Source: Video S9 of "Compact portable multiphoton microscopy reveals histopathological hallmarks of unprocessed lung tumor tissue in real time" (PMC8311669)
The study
The authors take fresh, unfixed, unstained pieces of human lung, tumour and non-tumour, removed during lobectomy, image them with a portable multiphoton microscope (1070 nm femtosecond laser, about 5 mW at the sample), and compare the images with standard stained histology of the same samples.

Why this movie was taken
It is an example of the fast "inspection" mode, used to move through a sample for an overview and to look for regions of interest. The sample is a mucinous adenocarcinoma. No dye or label is added. Green is third harmonic generation, which arises at interfaces and inhomogeneities such as cell membranes, nuclei and lipid bodies; red is second harmonic generation, from non-centrosymmetric molecules such as collagen fibres; blue is two-photon autofluorescence, from natural fluorophores including elastin fibres. One merged panel, about 1 s per image, clock 0 to 19 s, scale bar 100 µm. The field is moved through the tissue during recording, so the view itself shifts.

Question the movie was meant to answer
What tissue structure, if any, can be recognised in unprocessed tumour at about one image per second?

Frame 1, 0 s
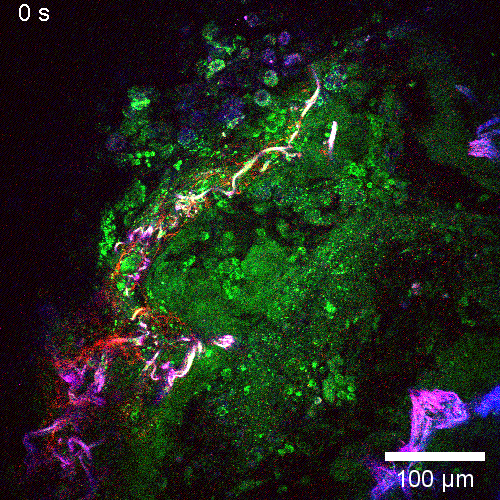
Healthy lung is an open foam of air-filled alveoli, whose thin walls carry capillaries on a mesh of elastin, which recoils after each breath, and collagen, which limits stretch. In mucinous adenocarcinoma, mucus-secreting tumour cells typically spread along or replace these walls and fill airspaces with mucin and shed cells. This excised piece no longer breathes or has blood flow, so the movie surveys architecture rather than a response: can matrix, cells and airspaces be told apart without stain at one image per second?

Here a wall-like strand still stands, curving for roughly 300 µm. Wavy fibres with strong autofluorescence, probably elastin, run along it among finer second-harmonic collagen fibrils, and thicker bundles of mixed signal lie apart from it. The space inside the curve is not the empty lumen of aerated lung: it holds third-harmonic-bright rounded cells and clumps, many about 10 µm across, in a diffuse, finely granular material that could be mucin, cell debris or out-of-plane tissue. On the outer side lie loose round cells of about 15 µm, several autofluorescent; alveolar macrophages are a good guess, but detached tumour cells are possible. The tissue looks like a remodelled, filled alveolar region, though this frame alone cannot identify which cells are malignant.

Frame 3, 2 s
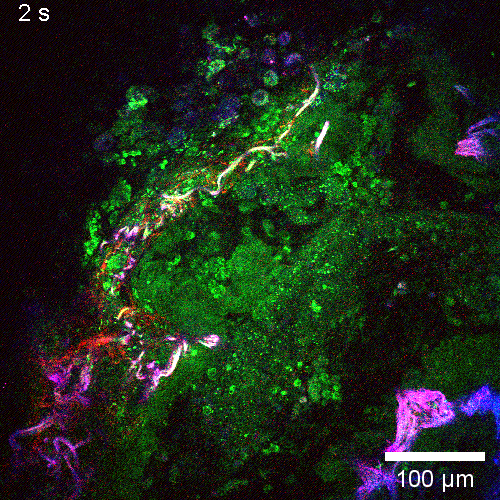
The tissue itself did not change: wall, matrix and cells stay still for the first second, then the field is carried about 15 µm sideways. The upper fibre and short rod seem to tilt only because the move began partway through the scan; everything at the same level shifts equally, so the fibres have not been stretched or straightened.

The rounded cells and granular material filling the space keep their places relative to the wall. That fits contents held by viscous mucin or by cell contacts, although still fluid would look the same over two seconds. The probable elastin fibres keep their kinks, as expected of matrix no longer stretched by inflation, though tumour remodelling could also distort them. Within the wall, collagen fibrils and fibre fragments ring a third-harmonic-bright body about 20 µm across, perhaps a cell cluster or a small vessel cut across. Its persistence shows that it is a real structure rather than noise, but not which cells it contains.

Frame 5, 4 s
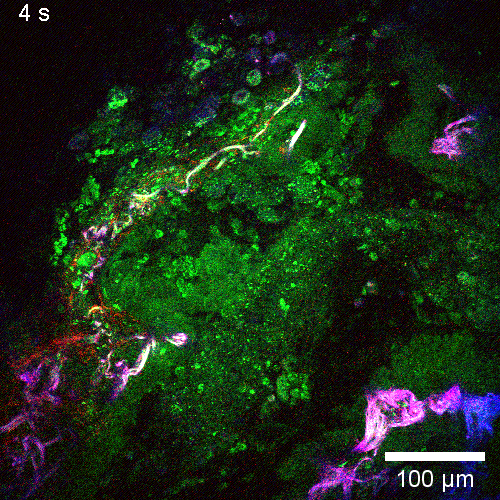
The tissue holds its form while the survey moves another 15–30 µm; the rod's brief straightening at 3 s and its return to a slant by 4 s confirm scan distortion, not fibre bending. The thick matrix bundle beyond the filled space now reads differently: its neighbouring segment, seen mainly by autofluorescence at 2–3 s, shows strong second harmonic once it leaves the field edge. Collagen cannot be laid down in a second, so second-harmonic signal is probably under-detected there, and the part still dominated by autofluorescence need not be collagen-free elastin. Collagen mixed with elastin would make this a thickened septum, a vessel sheath or tumour stroma.

A clump about 30 µm across, made of several third-harmonic-outlined cells, travels intact, as a shed tumour-cell cluster would, though packed inflammatory cells are possible. Between a dark, nearly cell-free gap and the bundle lies finely granular material with a lobed free edge but no resolved units inside; a layer of mucin-filled cells or a mucin pool would both look like this.

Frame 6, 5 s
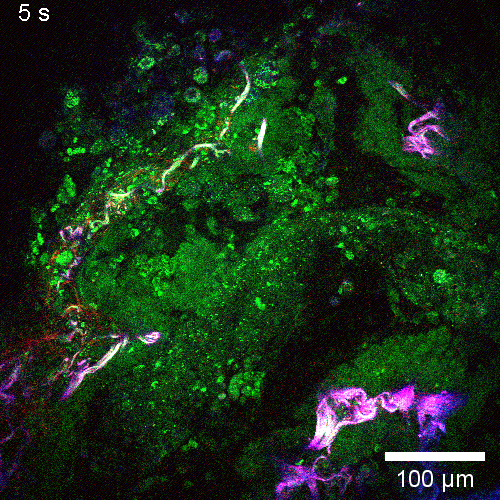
The matrix bundle beside the granular material now gives second harmonic along more of its length, which bears out the suspected edge loss. The segment that gave almost only autofluorescence at 4 s shows clear second harmonic once carried about 45 µm inward, while fibres nearing the opposite edge dim only modestly. Collagen is therefore probable, but not proven: second harmonic here follows autofluorescence closely along the fibres, as collagen wound with elastin or some fluorescence leaking into that channel would. The outermost tip still reads mainly as autofluorescence, so elastin there remains unproven. The bundle folds around a pocket about 50 µm across holding third-harmonic-bright specks. Folded septum, slack without inflation, or a small vessel's wall would both fit.

The granular material above the bundle now appears as a bounded mass roughly 130 µm wide, separated by a thin dark gap from a cell-rich area. Its free edge is scalloped and rounded units begin to show inside it, which fits packed epithelial cells, perhaps holding mucin, better than a free mucin pool. In the cell-rich area, a granular round cell about 14 µm across becomes clearer, probably through better detection or focus. The tissue itself shows no deformation beyond scan distortion.

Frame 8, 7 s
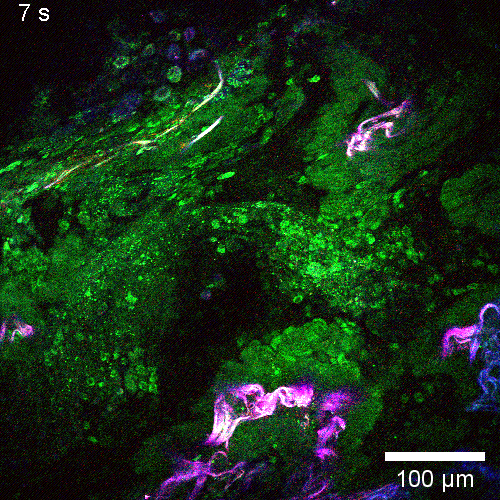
The granular mass beside the fibre bundle now reads firmly as a cell layer. Its free edge is scalloped, and its interior resolves into packed rounded units about 15–20 µm across. In mucinous adenocarcinoma, tall mucin-filled cells line stromal cores, so these are plausibly tumour cells on a fibrous core. Their smooth interiors would fit stored mucin, though third harmonic cannot identify it. Similar material borders the bundle's other side, as a papilla or thickened septum cut across would show.

Across the dark gap, a looser crowd of granular, roughly 10 µm cells fits shed tumour cells, macrophages or other inflammatory cells in an airspace. The bundle's outer tip, now well inside the field, still gives less second harmonic for its autofluorescence than the rest of the bundle, so it may be richer in elastin or lie at another depth. A new coil enters at the field edge; its inner limb gives second harmonic, while its outer limbs give mostly autofluorescence, as the edge loss seen earlier would produce.

The cells and matrix keep their arrangement: the upper two-thirds of the field catch up by about 25 µm at 6 s, and the survey then carries the middle and lower field about 100 µm by 7 s. The wall's apparent straightening is scan shear, not stretched elastin.

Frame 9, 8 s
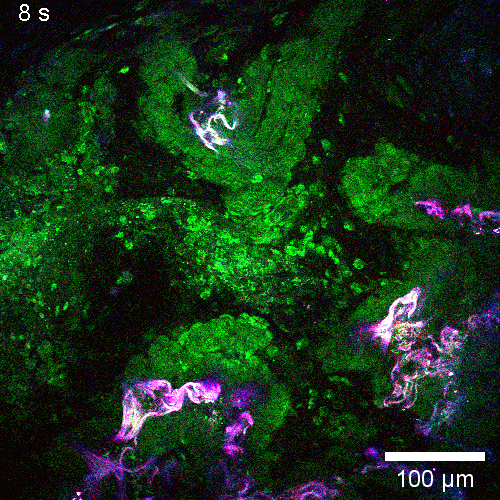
The tumour now shows a repeating architecture: smooth, finely granular layers wrap fibrous cores, with loose cells between them. Around the upper knot of second-harmonic and autofluorescent fibres, material roughly 50 µm or more thick forms a U-shaped cuff. The lobed mass to its side proves to have a fibre strand along it, and the scalloped mass below continues around the end of its bundle. This strengthens the epithelium-on-stroma reading: mucin-rich tumour cells probably cover papillae or thickened septa, with obliquely cut tall cells making the layer look thick. Packed mucin or out-of-focus tissue could still contribute.

Bright, roughly 10 µm cells scatter through the gaps, as shed tumour or inflammatory cells in residual airspaces would. The coil's outer limbs, mostly autofluorescent at 7 s, now give second harmonic along much of their length, so they probably contain collagen. The two signals follow the same wavy fibres, however, and almost no second harmonic stands apart from them in this field, unlike the fine fibrils at 0 s. Collagen wound with elastin fits; some fluorescence leak is possible. The knot's apparent refolding is scan shear as the survey advances about 90 µm, and further near the top, not fibre recoil.

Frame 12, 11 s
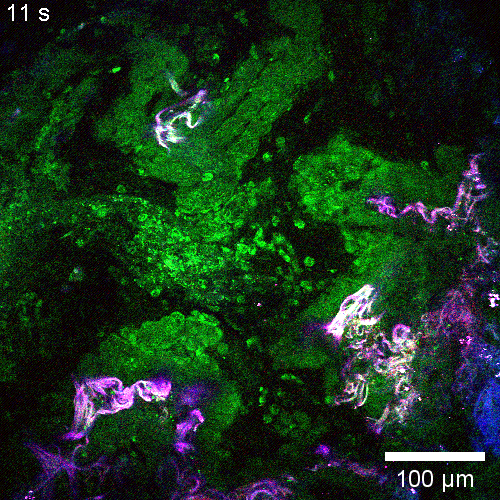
The papillae or thickened septa now look joined by a continuous connective-tissue scaffold, as expected if tumour epithelium grows over remodelled lung wall. The collagen strand inside the lobed mass runs on as a zigzag for roughly 80 µm and meets an upright fibre bundle, from which patchier matrix leads back toward the coil. The zigzag fits slack, uninflated septal matrix. A cellular layer flanks the coil and faces the lobed mass across a thin dark cleft, so two probable epithelial surfaces seem to line one narrow residual airspace.

Loose cells, including a speckled, ring-outlined one about 10 µm across, keep their places until 10 s; the survey then carries everything about 50 µm, less near the top, so the upper knot is sheared rather than refolded. The coil's stronger second harmonic again reflects better detection away from the edge. Beside it, a broad autofluorescent patch enters at the edge; elastin-rich stroma, a vessel wall or pigment-laden macrophages are possible, and weak second harmonic there does not exclude collagen.

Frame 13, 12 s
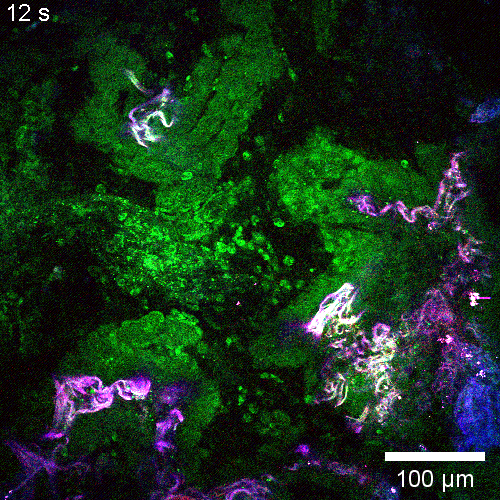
The tumour's papillae or thickened septa now appear to connect to broader stroma. A fine, weakly second-harmonic mesh spreads from the coiled collagen toward the large autofluorescent patch, as expected where septal collagen grades into a fibrous bed. The patch is now seen over at least 45 by 75 µm, with faint mottling and little second harmonic. That size argues against a single macrophage; elastin-rich stroma or a vessel wall fits better, though collagen so near the edge may be under-detected. A second autofluorescent patch enters higher up.

Clusters of intense specks around the stroma keep their places, so they are real. Their signal in several channels suggests carbon pigment, often held by macrophages in adult lung, but the movie cannot establish this; one cluster's new straight streak is a scan artefact.

Epithelial-like layers and loose cells travel together as the survey advances roughly 20 µm, more near the top, so the upper knot's changed tilt is not recoil.

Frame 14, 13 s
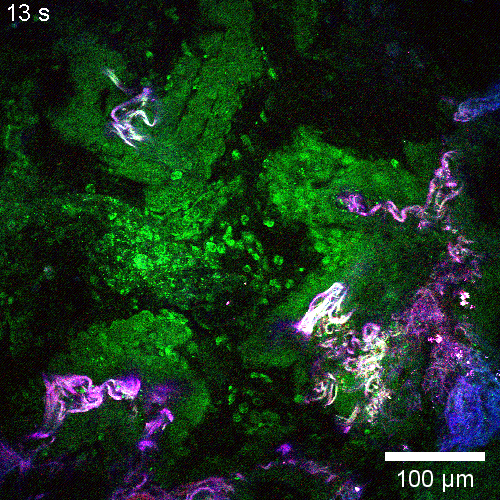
The tumour's architecture is unchanged, and the make-up of its stroma stays unsettled. The large autofluorescent patch still gives little second harmonic, which fades steadily from its inner border toward the field edge. The smaller upper patch, now seen as a tapering band at least 40 µm long, fades in the same way, with most second harmonic at its inner tip. Poorer detection near the edge could therefore explain much of this. Yet fibres at mid-height keep strong second harmonic at the same distance from the edge, so lower collagen content or a different depth in the patch may add to it. Elastin-rich stroma, mixed stroma or a vessel wall all remain plausible, and other fluorophores are possible. The fine second-harmonic mesh ends near the patch's inner border, which may be a tissue boundary or only a detection limit.

The tapering band's second harmonic makes some collagen likely and a lone macrophage less so.

The epithelial-like layers and loose cells keep their arrangement as the survey advances about 10 µm mid-field. Larger shifts at the top and bottom are scan shear, not tissue movement.

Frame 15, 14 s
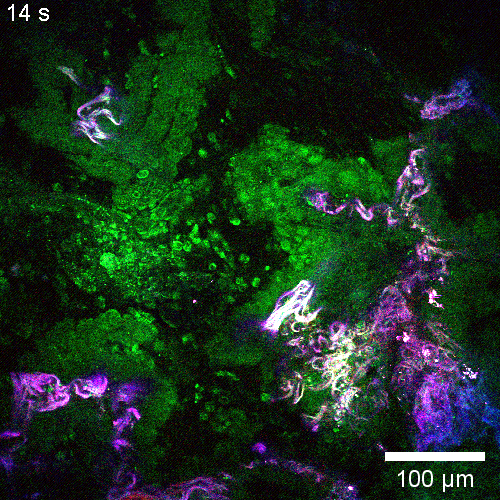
The stroma beside the tumour epithelium now gives more second harmonic than before. The part of the large patch that gave almost only autofluorescence at 13 s shows second harmonic through much of its inner half once carried about 33 µm inward, while tissue nearer the edge stays autofluorescent. Edge loss had therefore hidden much of this signal. The patch is probably at least partly collagenous and need not be a separate elastin compartment; dense mixed stroma or a vessel wall both remain possible.

The tapering band higher up now resolves into an elongated loop of second-harmonic and autofluorescent fibres about 45 µm long, as a slack septal fold or obliquely cut small vessel could look. More curled fibrils bridge the coil and the patch, supporting one continuous scaffold. A further cluster of intense specks, possibly carbon pigment, comes into view along this stroma.

The epithelial-like layers and loose cells keep their arrangement; their uneven displacement from top to bottom is scan shear.

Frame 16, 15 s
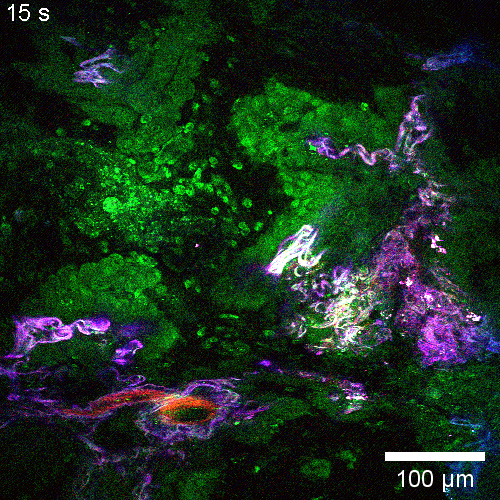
The tumour's connective scaffold now appears to carry a small vessel. About 55 µm of survey travel brings in a second-harmonic ring around a hollow containing faint third-harmonic granules; looser autofluorescent and second-harmonic fibres encircle it. The ring appears roughly 55 by 25 µm, but the tissue was moving along the scan direction, faster toward this end of the field, so its flatness is probably imposed by the scan. A collagenous wall within an elastic coat would look this way, so an arteriole or venule is likely. A small duct or gland is less likely but possible. The attached second-harmonic strand, about 100 µm long, could be a branch or collagen beside the vessel. In other mammalian soft tissue, second harmonic comes mostly from collagen and striated-muscle myosin (PMC3225396), so collagen is the likelier source than smooth muscle.

The ring and strand show little autofluorescence, unlike the mixed fibres elsewhere, which makes elastin in those fibres more plausible.

The large stromal patch now gives second harmonic almost throughout, while the upper loop loses it nearing the field edge: detection changed, not collagen. Epithelial-like layers and loose cells keep their arrangement; flattening of the upper knot is scan distortion.

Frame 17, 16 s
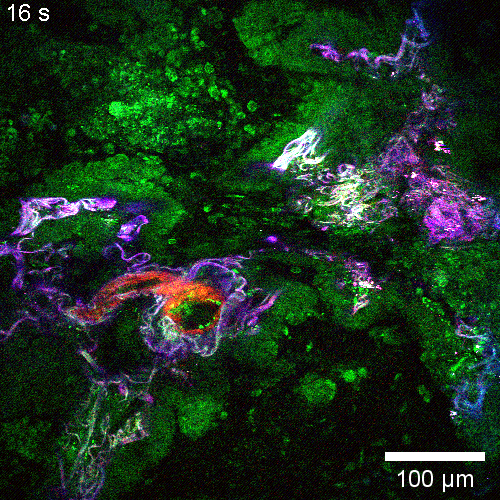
The small vessel in the tumour stroma now shows more of its probable wall plan. Its second-harmonic ring measures about 60 by 50 µm, nearly round now that it lies clear of the most distorted part of the scan. Third-harmonic granules line the hollow, as endothelial cells or leftover blood cells might, and wavy autofluorescent and second-harmonic fibres form a loose outer coat like an adventitia. The attached strand splits into two second-harmonic bands around a dark slit, which favours a branch or bend cut lengthwise over plain collagen. An arteriole or a venule would fit, and nothing here separates them; a duct is not excluded.

About 100 µm of survey travel also exposes a fibre sheaf below the vessel, flanked by smooth third-harmonic material, which repeats the epithelium-on-stroma pattern. Rounded masses 35–45 µm across lie in or beside a dark space; they could be shed tumour clusters or papillary tips cut across. The coil's compression is scan distortion, not contraction.

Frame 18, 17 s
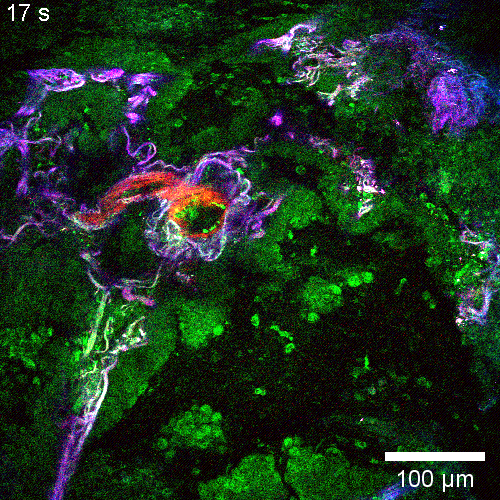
The tumour now shows a probable epithelium-lined septum beside a residual airspace. The fibre sheaf below the vessel continues as a tapering cord of mixed second-harmonic and autofluorescent fibres for about 200 µm, and fine strands link it to the vessel's surroundings. A smooth third-harmonic layer, roughly 30–50 µm thick, follows its side and ends sharply at a dark space, as mucin-rich tumour cells growing along an alveolar wall would.

In that space, a newly exposed rosette about 55 by 45 µm resolves into rounded units of about 10 µm, with no fibrous core visible. A shed or micropapillary tumour cluster, or a papillary tip cut across, fits best; packed macrophages are possible. Larger masses beyond it meet at a narrow cleft, probably neighbouring tumour fronds.

The vessel ring keeps its size, and its granules keep their places along the wall, which favours lining or adherent cells over drifting contents. The survey advances about 95 µm, more near the top, so the coil's flattening is scan shear.

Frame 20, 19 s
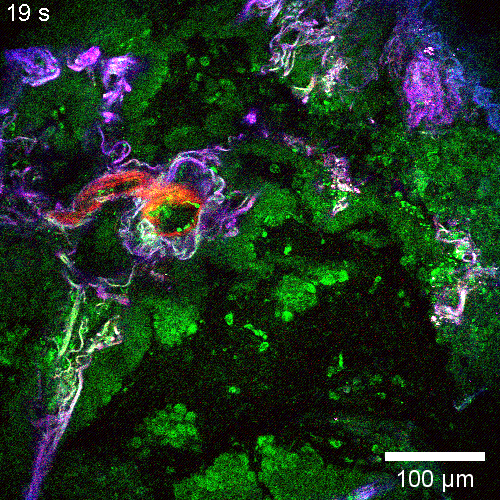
The tumour tissue did not change in these last two seconds; it holds still until 18 s, then the survey carries it about 25 µm. The upper coil and nearby stroma regain their height as soon as the travel stops, confirming that their flattening at 17 s was scan shear.

A couple of third-harmonic granules show at the edge of the dark slit in the vessel's side strand, but they were much fainter at 18 s, so they add little to the reading of a branch cut lengthwise. The granules along the ring keep their places; arteriole and venule both remain possible. The rosette, cell clusters and single cells in the dark space shift by the same distance as the walls, as cells held in mucin or attached out of plane would, although still fluid is not excluded. The outer fibre knot shows more second harmonic away from the edge, so it probably contains collagen.

At one image per second, unstained tissue thus shows stroma, a probable vessel, epithelial-like layers, cell clusters and airspaces; malignancy and mucin still need histology.

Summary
Healthy lung has thin elastin- and collagen-supported walls around open alveoli. In mucinous adenocarcinoma, tumour cells typically grow along or replace these walls. This excised tissue showed no visible response: changes came from survey travel, scan shear and weaker second-harmonic detection near the field edge.

At 0–5 s, a curved wall of wavy, probably elastic fibres and finer collagen bordered a space packed with cells and granular material. At 5–7 s a granular mass on a fibre bundle resolved into packed, cell-sized units; by 8–12 s similar layers wrapped fibrous cores, probably tumour epithelium on papillae or thickened septa, with loose cells between. At 12–15 s the cores appeared to join broader stroma, whose second harmonic became clearer as it moved inward. At 15–19 s a probable small vessel appeared, with a second-harmonic wall, granules along its lining and a loose mixed-fibre coat. From 17 s an epithelium-lined septum bordered a space holding cell clusters.

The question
The movie answers the question partly. Architecture is clearly recognisable at one image per second: a fibrous wall and individual round cells at 0 s, layered probable epithelium on matrix cores at 8–12 s, stroma at 12–15 s, a vessel-like ring at 15–19 s, and cell clusters in a space at 17–19 s. Structures persist between frames and usually resolve best when travel pauses, as at 18–19 s. Cell identity is less clear. Nothing here proves malignancy, identifies mucin, or separates macrophages from shed tumour cells, and this movie shows no non-tumour tissue. Those points need matched histology.

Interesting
Cell clusters lie apparently detached in the space at 17–19 s. They could be micropapillary tufts or tumour spread through airspaces, known in lung adenocarcinoma, but papillary tips can look free and cutting dislodges cells; in one specimen study knife artefacts were mostly single cells rather than clusters (PMC7970243). Confidence is low to moderate; depth stacks, then cytokeratin and CD68 staining, would test this.

The probable vessel's inner wall gives second harmonic with little autofluorescence, while its coat gives both (15–19 s). This suggests collagen inside an elastic-rich coat. I am fairly confident of the layering, less of its composition, and cannot tell arteriole from venule. CD31, smooth-muscle actin and elastic stains, with polarisation-resolved second harmonic, would test it.

In the bundle, coil and zigzag strand at 13–14 s, second harmonic follows autofluorescence almost fibre for fibre (correlation about 0.9, against about 0.2 around the vessel and 0.2–0.6 in the study's non-tumour survey). Elastin and collagen condensed together in collapsed septa would do this, but so would elastin fluorescence leaking into the second-harmonic channel. Lung tumours in other work accumulate disorganised elastin not mixed with collagen (PMC12392685), which keeps the second reading open. Confidence in the pattern is high, in its cause low; emission spectra or lifetimes, with elastic stains, would separate them.

